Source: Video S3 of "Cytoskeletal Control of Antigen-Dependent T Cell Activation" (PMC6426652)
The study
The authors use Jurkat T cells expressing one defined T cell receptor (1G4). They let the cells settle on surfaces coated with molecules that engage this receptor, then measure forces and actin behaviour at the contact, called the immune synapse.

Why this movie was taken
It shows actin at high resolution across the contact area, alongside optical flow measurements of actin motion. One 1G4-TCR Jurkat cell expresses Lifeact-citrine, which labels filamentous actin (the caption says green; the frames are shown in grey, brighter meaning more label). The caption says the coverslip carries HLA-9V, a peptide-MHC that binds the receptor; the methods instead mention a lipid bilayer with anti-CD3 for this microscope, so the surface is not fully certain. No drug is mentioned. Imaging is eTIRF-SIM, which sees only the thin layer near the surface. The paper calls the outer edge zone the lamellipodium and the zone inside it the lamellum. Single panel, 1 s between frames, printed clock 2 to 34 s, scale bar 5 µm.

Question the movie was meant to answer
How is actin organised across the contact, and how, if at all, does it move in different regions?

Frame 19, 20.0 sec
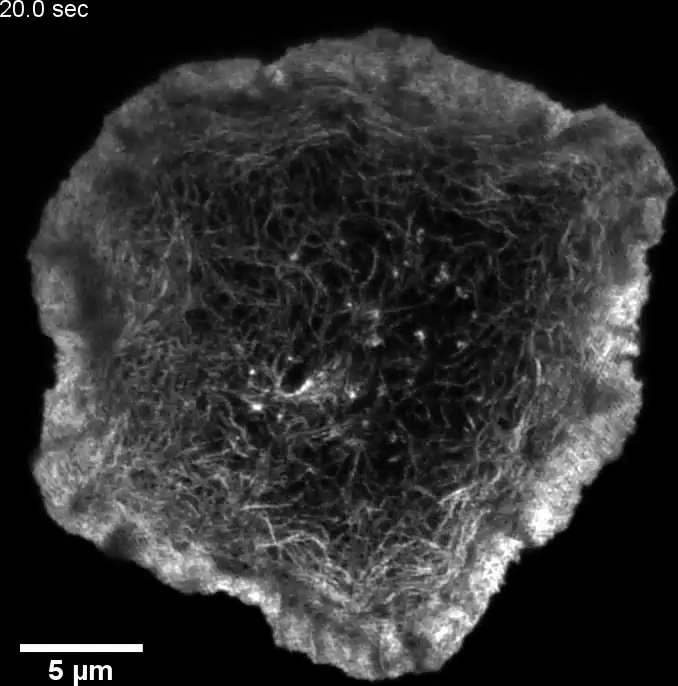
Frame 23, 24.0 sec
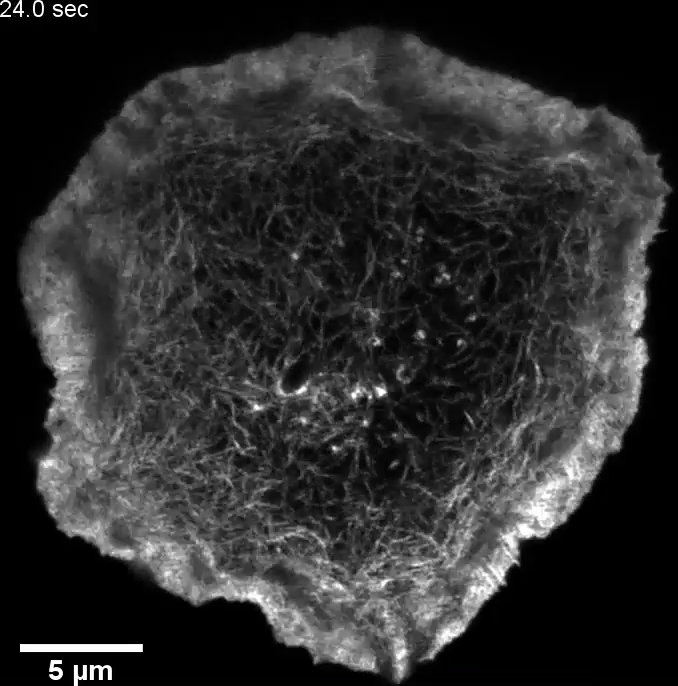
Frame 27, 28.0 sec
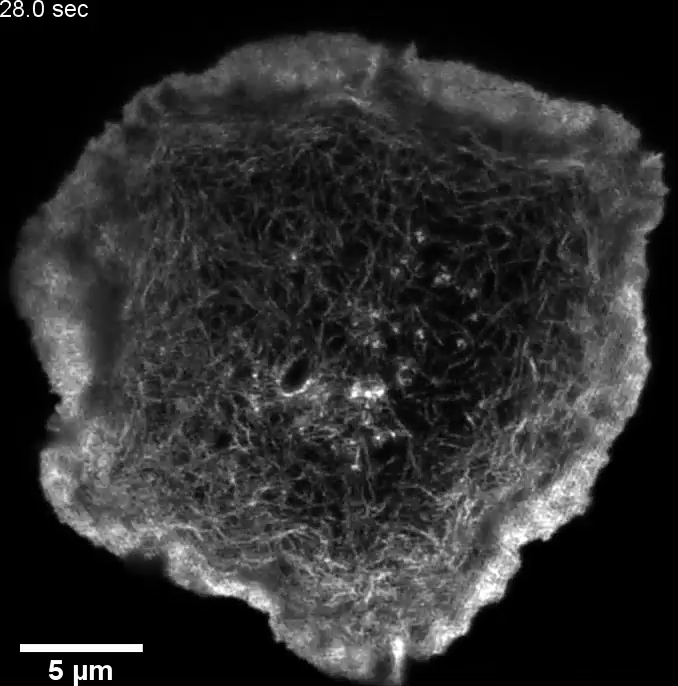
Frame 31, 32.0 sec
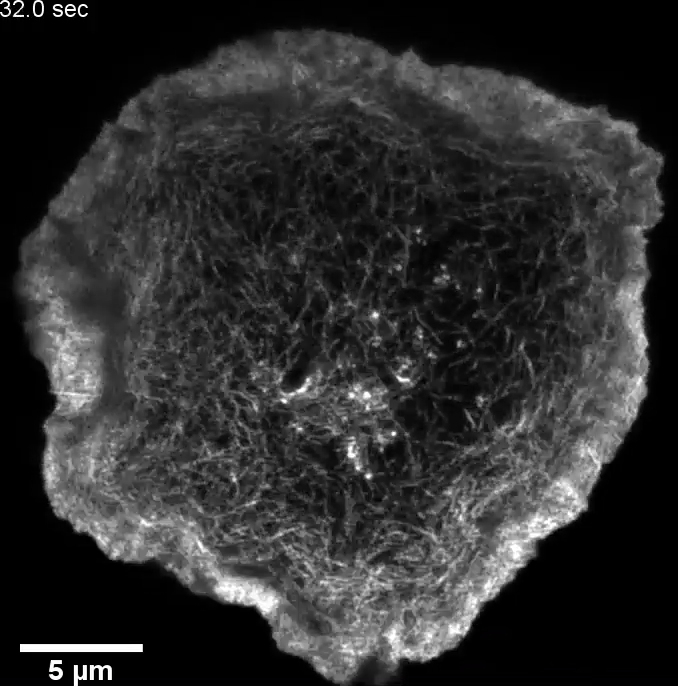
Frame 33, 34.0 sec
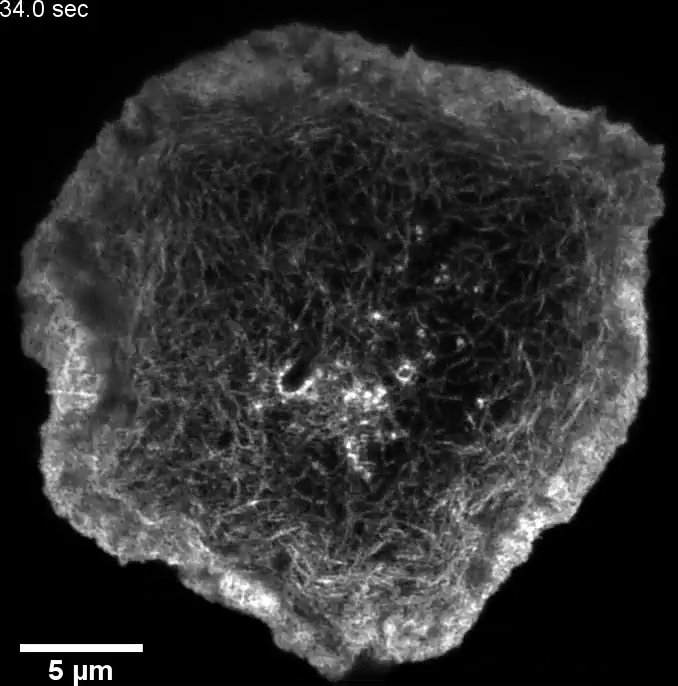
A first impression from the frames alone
A sub-micrometre actin ring is built in place: faint ring, then bright arc, then closed ring around a dark core. The frames show a faint ring from about 23-24 s that brightens on one side as an arc (about 29-32 s) and becomes a closed ring by 34 s. It keeps its place, with no obvious transport of actin to it. Closure over about 10 s with a persistently dark core differs from the neighbouring solid foci, which flicker without becoming rings. In other cells, actin rings or coats form around exocytic or endocytic membrane sites and around podosome-like or invasive protrusions. Which of these applies here is inference. One-sided brightening before closure suggests polarised nucleation, or a tilted structure gradually coming into the thin imaged layer.

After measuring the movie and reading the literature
A small actin ring assembles at T-cell contact
In one activated T cell, one actin crescent about half a micrometre across brightens unevenly at a fixed spot and closes into a ring in the last two frames, resembling in size and shape the actin rings already described by overlapping authors in HeLa and mast cells.

This is one ring, in one cell, closed in the last 2 of 33 frames. No available movie can test repetition, and no second channel can test its cause. Raw unreconstructed data were not available.

Jurkat T cells build a sparse central actin mesh inside a dense rim. In that mesh, beside a bar of bright foci, the first reader saw a ring built in place from faint ring through arc to closed ring.

The ring is present in the processed pixels. A blind search puts the site first among about 500 candidates in frames 32 and 33 and second in frame 30. A circle fit gives a diameter of 0.52-0.69 µm in frames 23-33, and the wall goes from strongly one-sided to even in frame 33. The wall brightens about fourfold while the image median hardly changes, without local drift.

Several measurements count against the original story. Before frame 29 the site ranks only 23-105 in single frames, so the early 'faint ring' is a crescent. Growth is uneven, with a two-bar stage. The core fills partly and ends brighter than typical central mesh. The surrounding mesh brightens too. A similar crescent stands at the spot in frames 3-8 and scores well in averages, but only one of three early fits matches the later size, and frames between the two crescents sometimes score as high. Repeated assembly at this site is therefore possible, not shown. The clock is also doubtful: Figure S3's '60 s' panel matches, by eye, the frame stamped 24 s.

The leading reading, about 45%, is a cortical actin vortex. Overlapping authors described ring-like, Arp2/3-dependent vortices of 500 +/- 50 nm in HeLa cells with the same label and imaging, and vortices in activating mast cells. Against it, HeLa vortices showed some rotation and were free of surrounding actin; I established neither here. Nearly as likely, about 40%, is actin assembling around a membrane pit or compartment, favoured by the fixed place, a dark slot with an actin cup nearby, and overlap of central actin foci with membrane dye in one other cell (r = 0.69, bleed-through not excluded). Tilt, chance alignment and reconstruction halo share the rest.

The paper's passages and supplement do not mention the ring; an unmarked crescent is visible in Figure S3. I found no T-cell report, but the group's main T-cell actin paper could not be opened. What may be new is small: one such ring in a Jurkat contact and its crescent-to-ring closure. I class it as a new case of a known kind.

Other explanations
1. Actin assembling round a membrane object or invagination (endocytic site, docked compartment, fold), about 40%. FOR: fixed place, possible earlier crescent there, a nearby larger dark slot with an actin cup; in 1 other cell (mmc7) central actin foci coincide with CellMask-bright spots (r = 0.69 at best shift, close to the panel registration; median over shifts -0.02, 95th percentile 0.27). AGAINST: no membrane channel here; those confocal foci are not rings; bleed-through not excluded. Not exclusive of the vortex reading. 
2. Tilted or vertical structure entering the imaged layer, about 7%. FOR: one-sided brightening. AGAINST: local change, flat image median, no drift; a purely local tilt is not excluded. 
3. Foci or crossing filaments in a circle by chance, about 5%. FOR: two-bar stage, ordinary ranks before frame 29. AGAINST: rank 1 in frames 32-33, steady fit over 11 consecutive frames. 
4. SIM halo or compression, about 3%. FOR: blocky compression, mottled late frames, no raw data. AGAINST: a halo surrounds a bright centre and is symmetric; this has a bright one-sided wall; bright isolated foci show no such ring by eye. 
5. Podosome-like protrusion: not favoured, since these have a bright actin core (established knowledge).

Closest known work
Nearest opened: PMC5316839 (passages): HeLa cortical actin vortices, ring-like, 500 +/- 50 nm, Arp2/3-dependent, Lifeact-citrine eTIRF-SIM. Same: size, ring shape, method. Differs: cell type, rotation reported there, free of peripheral actin there. Left as possibly new: one similar ring in a Jurkat contact and its crescent-to-ring closure. 
PMC6405992 (opened, passages): vortices and asters in activating RBL mast cells; same kind in an immune cell; differs in cell and receptor. 
PMC6898998 (opened, passages): Jurkat and primary T cells by TIRF-SIM; reports lamellipodium, lamellum and ramified network, and says foci are absent in Jurkat; no central submicron rings in passages read. 
PMC4355629 (abstract only): WASP-dependent actin foci in primary T cells. 
PMC9217951 and PMC10393992 (abstracts only): asymmetric actin at clathrin sites in mammalian cells. 
PMC5479650 (ramifying T-cell actin network; could not be opened): the likeliest place for a prior T-cell report, unread.

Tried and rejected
A free-centre ring fit gave diameters scattered from 0.33 to 0.78 µm and moved onto other features; replaced by a blind map search and a constrained circle fit. A first version of that fit returned nothing. Drift, frame repeats and global brightening do not explain the ring. Saturation is low (0.2-0.3% of pixels, scale bar included). Rotation not established: the brightest angle varies without consistent direction. Repeats in four other movies not testable for resolution. Two searches for T-cell actin rings at endocytic or secretory sites found no direct match.

